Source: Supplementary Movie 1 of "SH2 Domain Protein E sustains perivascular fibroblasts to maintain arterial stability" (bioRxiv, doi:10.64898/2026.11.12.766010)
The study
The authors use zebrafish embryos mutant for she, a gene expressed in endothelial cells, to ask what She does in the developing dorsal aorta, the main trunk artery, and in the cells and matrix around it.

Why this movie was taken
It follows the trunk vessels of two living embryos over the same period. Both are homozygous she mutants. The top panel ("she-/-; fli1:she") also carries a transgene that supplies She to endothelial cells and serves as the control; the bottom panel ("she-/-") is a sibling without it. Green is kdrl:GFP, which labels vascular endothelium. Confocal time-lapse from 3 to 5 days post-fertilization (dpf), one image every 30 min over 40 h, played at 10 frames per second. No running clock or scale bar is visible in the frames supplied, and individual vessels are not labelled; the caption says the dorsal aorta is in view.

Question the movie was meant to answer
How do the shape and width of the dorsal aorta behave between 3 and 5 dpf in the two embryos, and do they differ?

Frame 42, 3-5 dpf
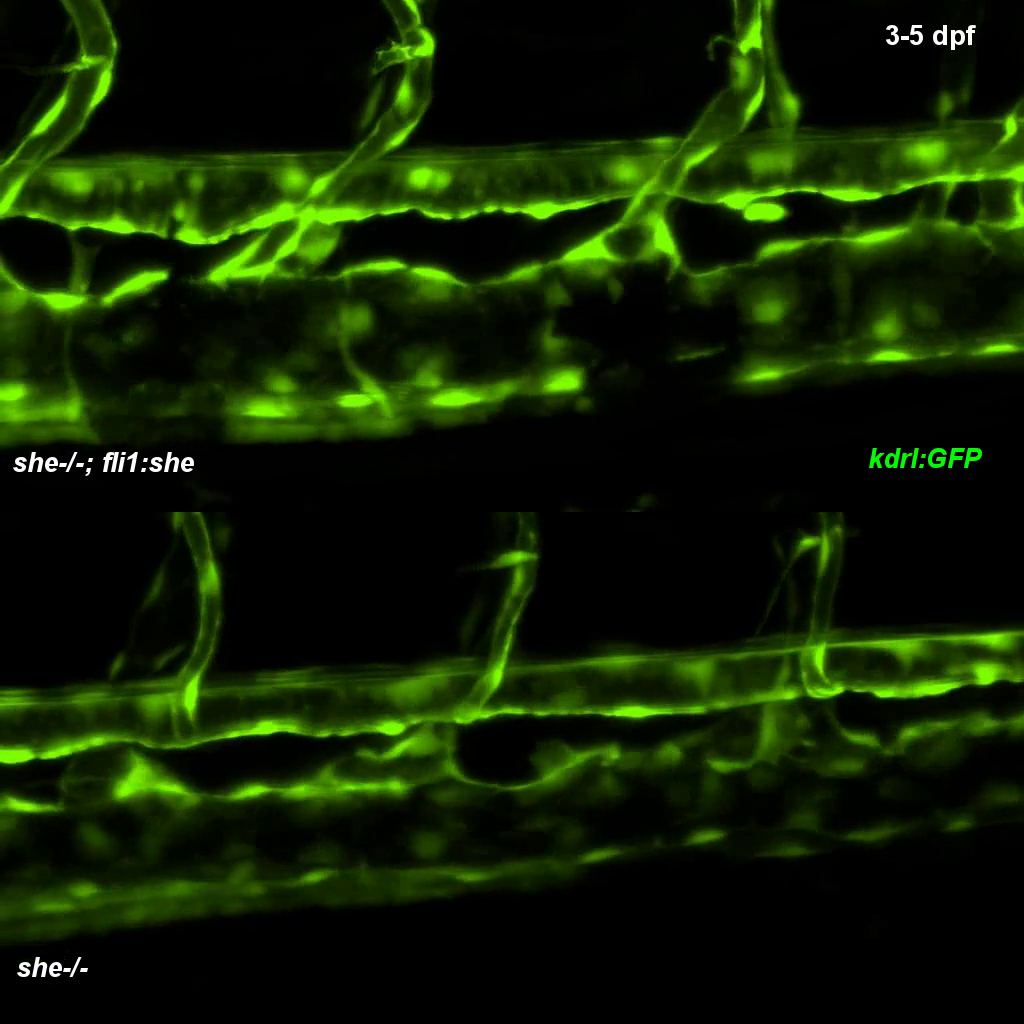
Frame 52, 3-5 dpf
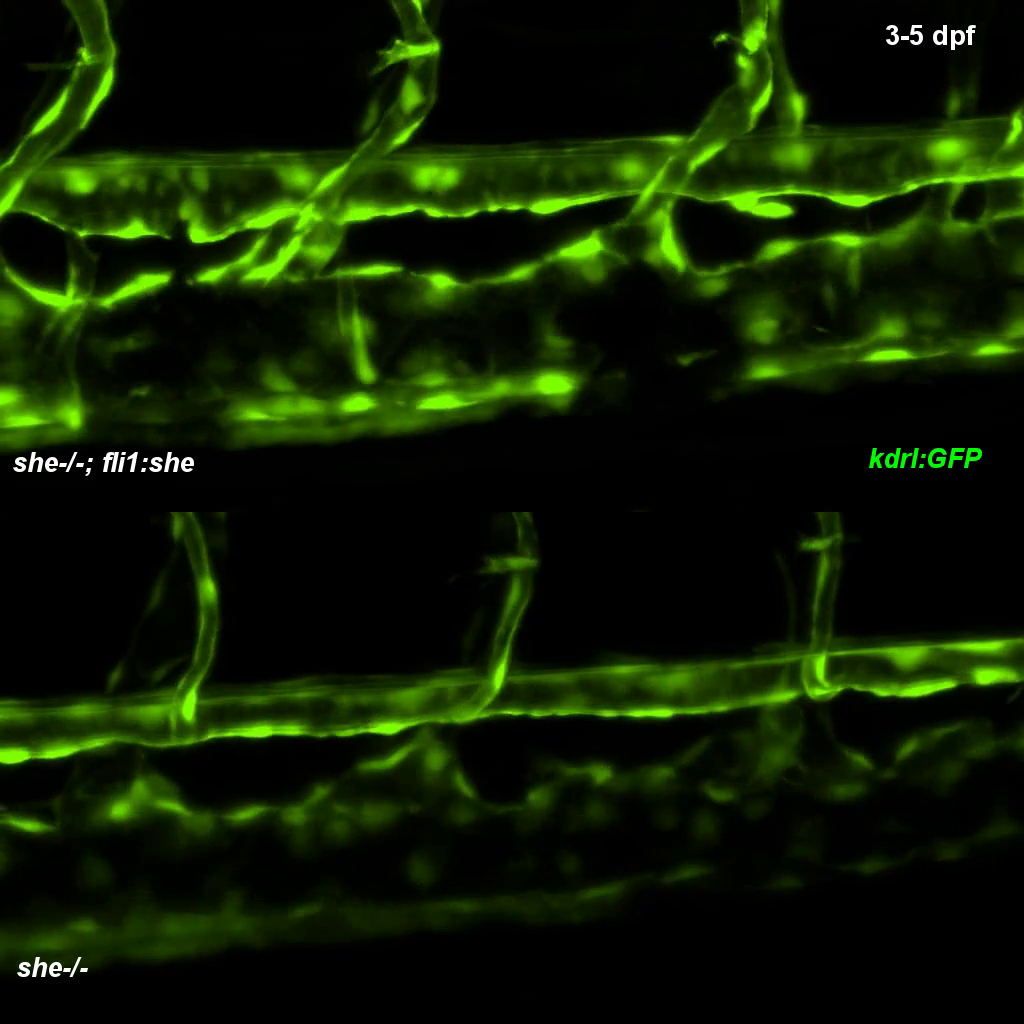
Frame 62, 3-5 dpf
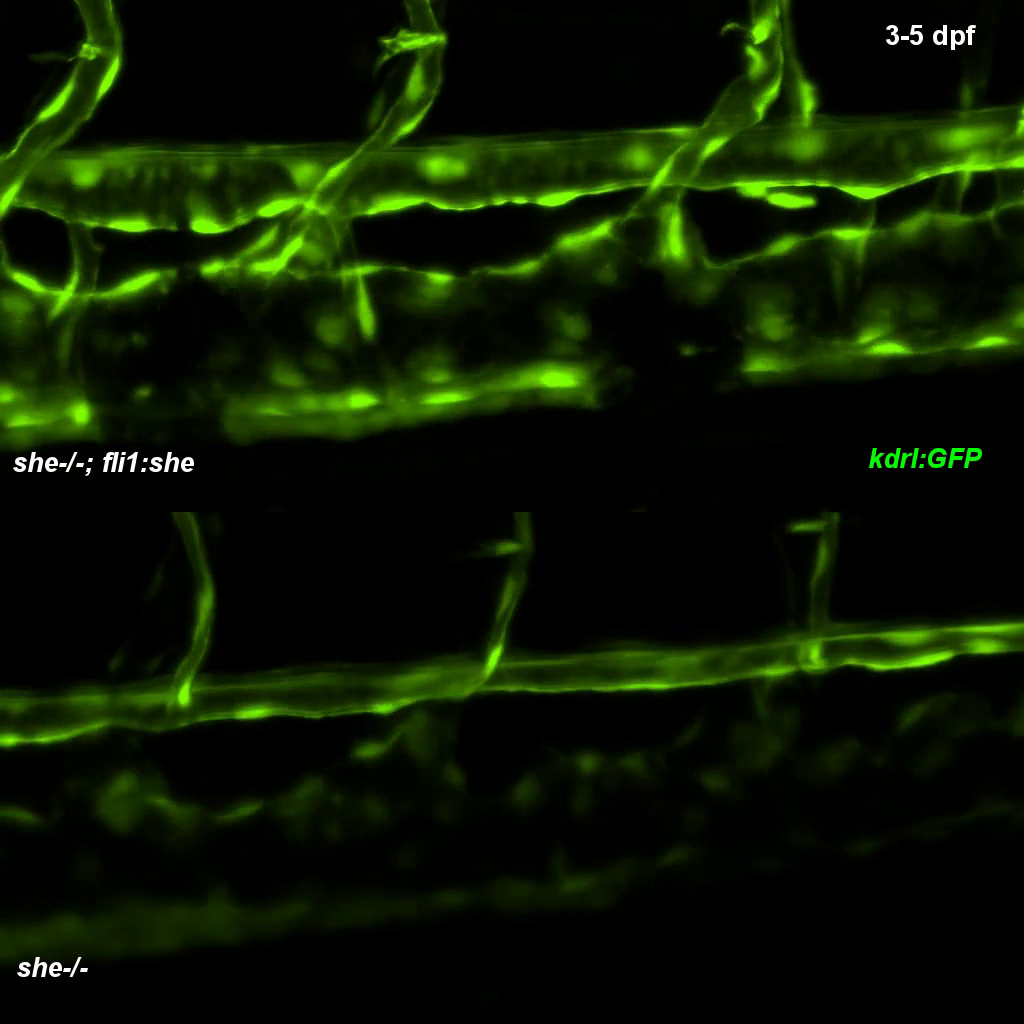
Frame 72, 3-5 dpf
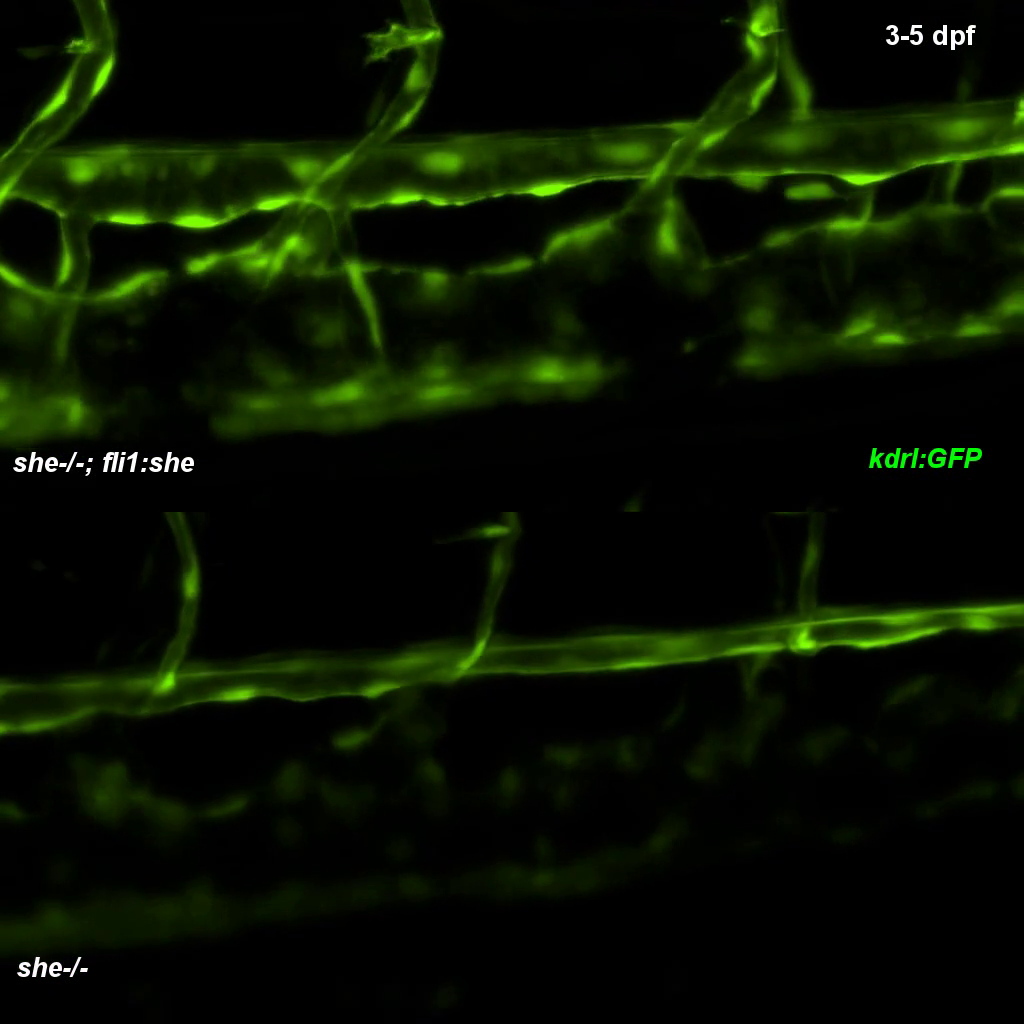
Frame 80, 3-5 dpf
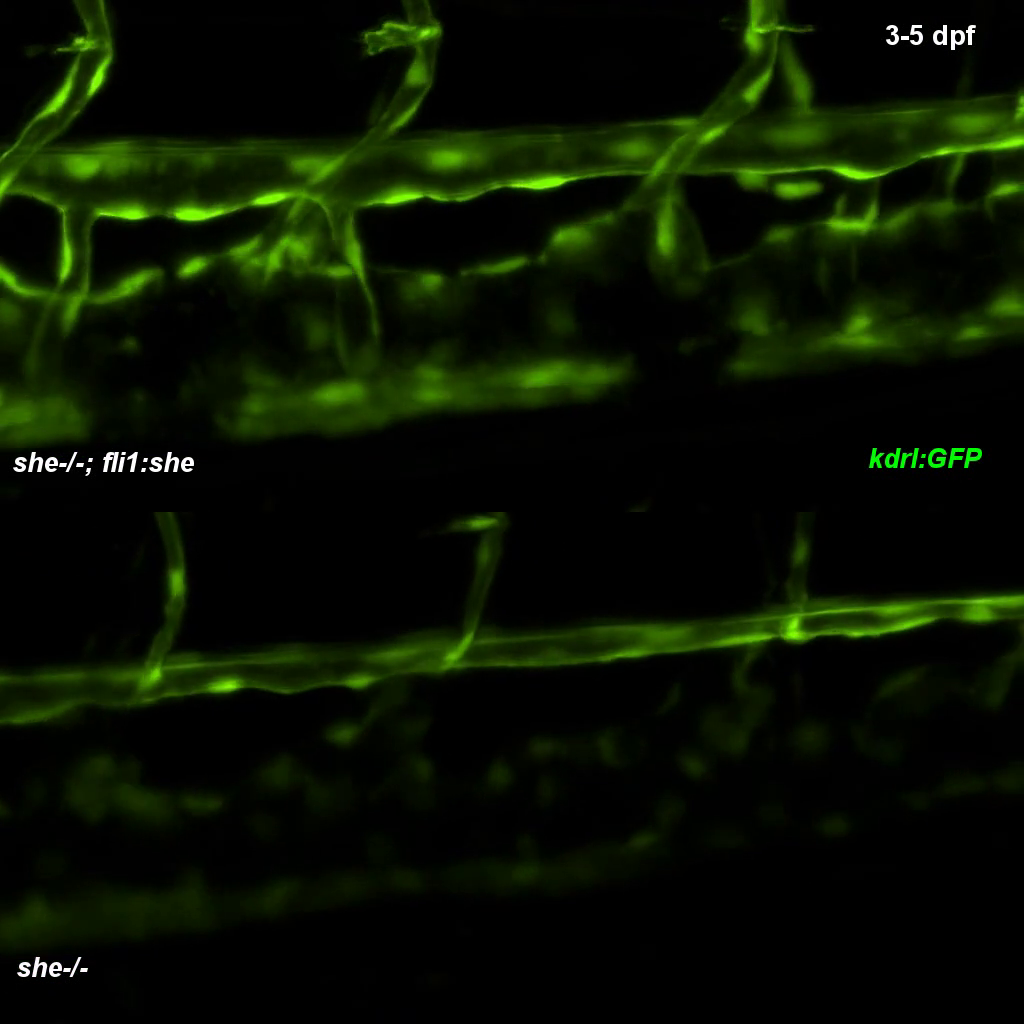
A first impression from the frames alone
Aortic narrowing has two phases: a slow one shared by both embryos, then a rapid mutant-only one that stops at a residual width. Seen: both aortas slim together until about frame 37-42. The mutant then narrows to about half its starting width and holds there from about frame 72, while the rescued aorta stays wide. Established: earlier work found circulation failing in she mutants from 4 dpf, with aortic collapse judged secondary. Inference: the late onset and plateau look more like a switch, such as loss of pressure or an active contraction that reaches a limit, than an exaggeration of the shared slimming. The mutant does not dilate at any point in this window.

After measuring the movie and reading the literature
One mutant aorta narrows slowly, then fast, then stops
In a single time-lapse of one she mutant zebrafish and one rescued sibling, both main arteries slimmed by about a fifth over roughly 18 hours, then the rescued one nearly stopped while the mutant's narrowed about twice as fast for 12 hours and levelled off at a little under half its starting width.

What cannot be tested comes first: this is one mutant and one rescued sibling, with no other long movie, no flow or heartbeat record and no cross-section over time. Nothing here can show that she mutants in general narrow in two phases, or why.

The zebrafish dorsal aorta normally slims between 2 and 5 days while mural cells join it. she mutants go further: the vessel narrows and blood flow fails at about 4-5 days.

In this mutant a second phase is visible. I measured width in gaps between side branches. By frames 35-39 the mutant and the one cleanly measured rescued window had slimmed to 0.80 and 0.82 of their starting widths. The rescued vessel almost stopped at about frame 34 and ended at 0.78. The mutant sped up from 0.45 to 1.04 pixels per frame at frame 42, stopped at about frame 66 and ended at 0.46. All four mutant windows accelerated. Two breaks fit far better than none or one (BIC -8 against 165 and 136), and the times hold across five thresholds.

Some results count against a clean switch. Onset ranges from frame 36 to 48 along the vessel, and one window needs three breaks. Other rescued windows slimmed and then gave unreliable, wider readings. The residual width falls from 0.54 at the left to 0.35 at the right, where the lumen may be nearly closed. A mutant in Movie 2 was apparently already narrower than wild type at 3.5 days.

Bleaching is not the cause: dimming sharp frames to a quarter leaves width unchanged. The mutant field jumps 17 pixels at frames 43-44, close to the break. Width barely steps there, but a disturbance of the embryo remains possible. A side view cannot tell narrowing from flattening.

The cause is inferred. Mural constriction of a weak wall fits the authors' ablation and vasodilator results in other embryos. Pressure loss also fits: heart-arrested tnnt2 morphants have a narrow aorta, and the authors leave the order of heart and vessel failure open. Fading lumen texture gives mixed timing and decides nothing.

The nearest paper opened, PMC10798624, reports the same wide-then-narrow aorta at daily points. The source paper shows this movie, calls the narrowing progressive, and in the figures I viewed plots only single-time-point diameters. Figures 1, 3-5, 8 and 9 and most supplementary figures were not viewed. What remains new is the shape of one width curve, which needs several siblings filmed with flow and cross-section.

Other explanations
1. Pressure loss first, with passive recoil to an unpressurised width (about 25% as sole cause). For: the 2024 paper judged DA collapse likely secondary to failing circulation, and tnnt2 morphants have a narrow, collapsed DA; regurgitation at 4 dpf, order unresolved by the authors. Against: mural ablation prevents collapse. Lumen texture, a possible but unvalidated flow sign, gives mixed timing: window 240-400 falls 0.094 to 0.038 and window 545-720 from a peak of 0.096 to 0.047 by frames 44-49; window 15-60 is already 0.035 by frames 32-37; window 870-1010 is still 0.054 at frames 44-49 and falls afterwards. The rescued window also fades, later, from about 0.07 to 0.036. High frame-to-frame correlation means much of it is static structure.
2. This embryo deteriorating or disturbed in the mount (10-15%). For: severe dimming, field jump at the break. Against: narrower mutant DA in separate 5 dpf cohorts, though those show narrowing, not its time course.
3. Flattening or rotation without equal loss of cross-section (5-10%). Not excluded from a side view; the Fig 10 cartoon draws a flattened DA.
4. Bleaching or threshold artefact: not supported.
5. Steady narrowing from 3 dpf: disfavoured in this embryo (BIC), untested in others.

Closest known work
Nearest, opened in passages: PMC10798624. Same: she mutant DA wider at 1-2 dpf, narrower at 4 dpf, collapse judged likely secondary; She supplied at 3-3.5 dpf prevents collapse; tnnt2 MO narrows the DA. Differs: fixed daily points. What is left as new: the half-hourly width curve of one mutant, with its acceleration, plateau and uneven end width.
PMC7644104, opened in passages: ablating sclerotome-derived cells reduces mean DA diameter; no time course, no she mutant.
PMC11392406, abstract only: DA slimming at 48-72 hpf by endothelial elongation; earlier window.
PMC10349984, abstract only: preprint of PMC10798624.

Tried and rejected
Early trackers locked onto the vein roof or lost the dark lumen; numbers discarded. Rescued windows 735-790 and 790-850 overlap a vessel and a detached bright cell. Lumen texture as a flow proxy: mixed timing, rejected as evidence. Movie 2: wild-type DA about 93-98 px with a 2.1 Hz beat; mutant about 70-75 px at 3.5 dpf, its trace too noisy for a rate. If magnification matches, that mutant (1 of 1) was already narrower than wild type at a time equivalent to about frame 25 here, against a general late divergence. Mutant and rescued start at similar widths (76.8 and 77.0 px), so this pair does not show the enlarged 3 dpf mutant aorta that the paper reports against wild type, if magnification matches. Searches 16, 17, 22, 23, 33, 34 and 39 returned no matching width-time series among titles and abstracts.

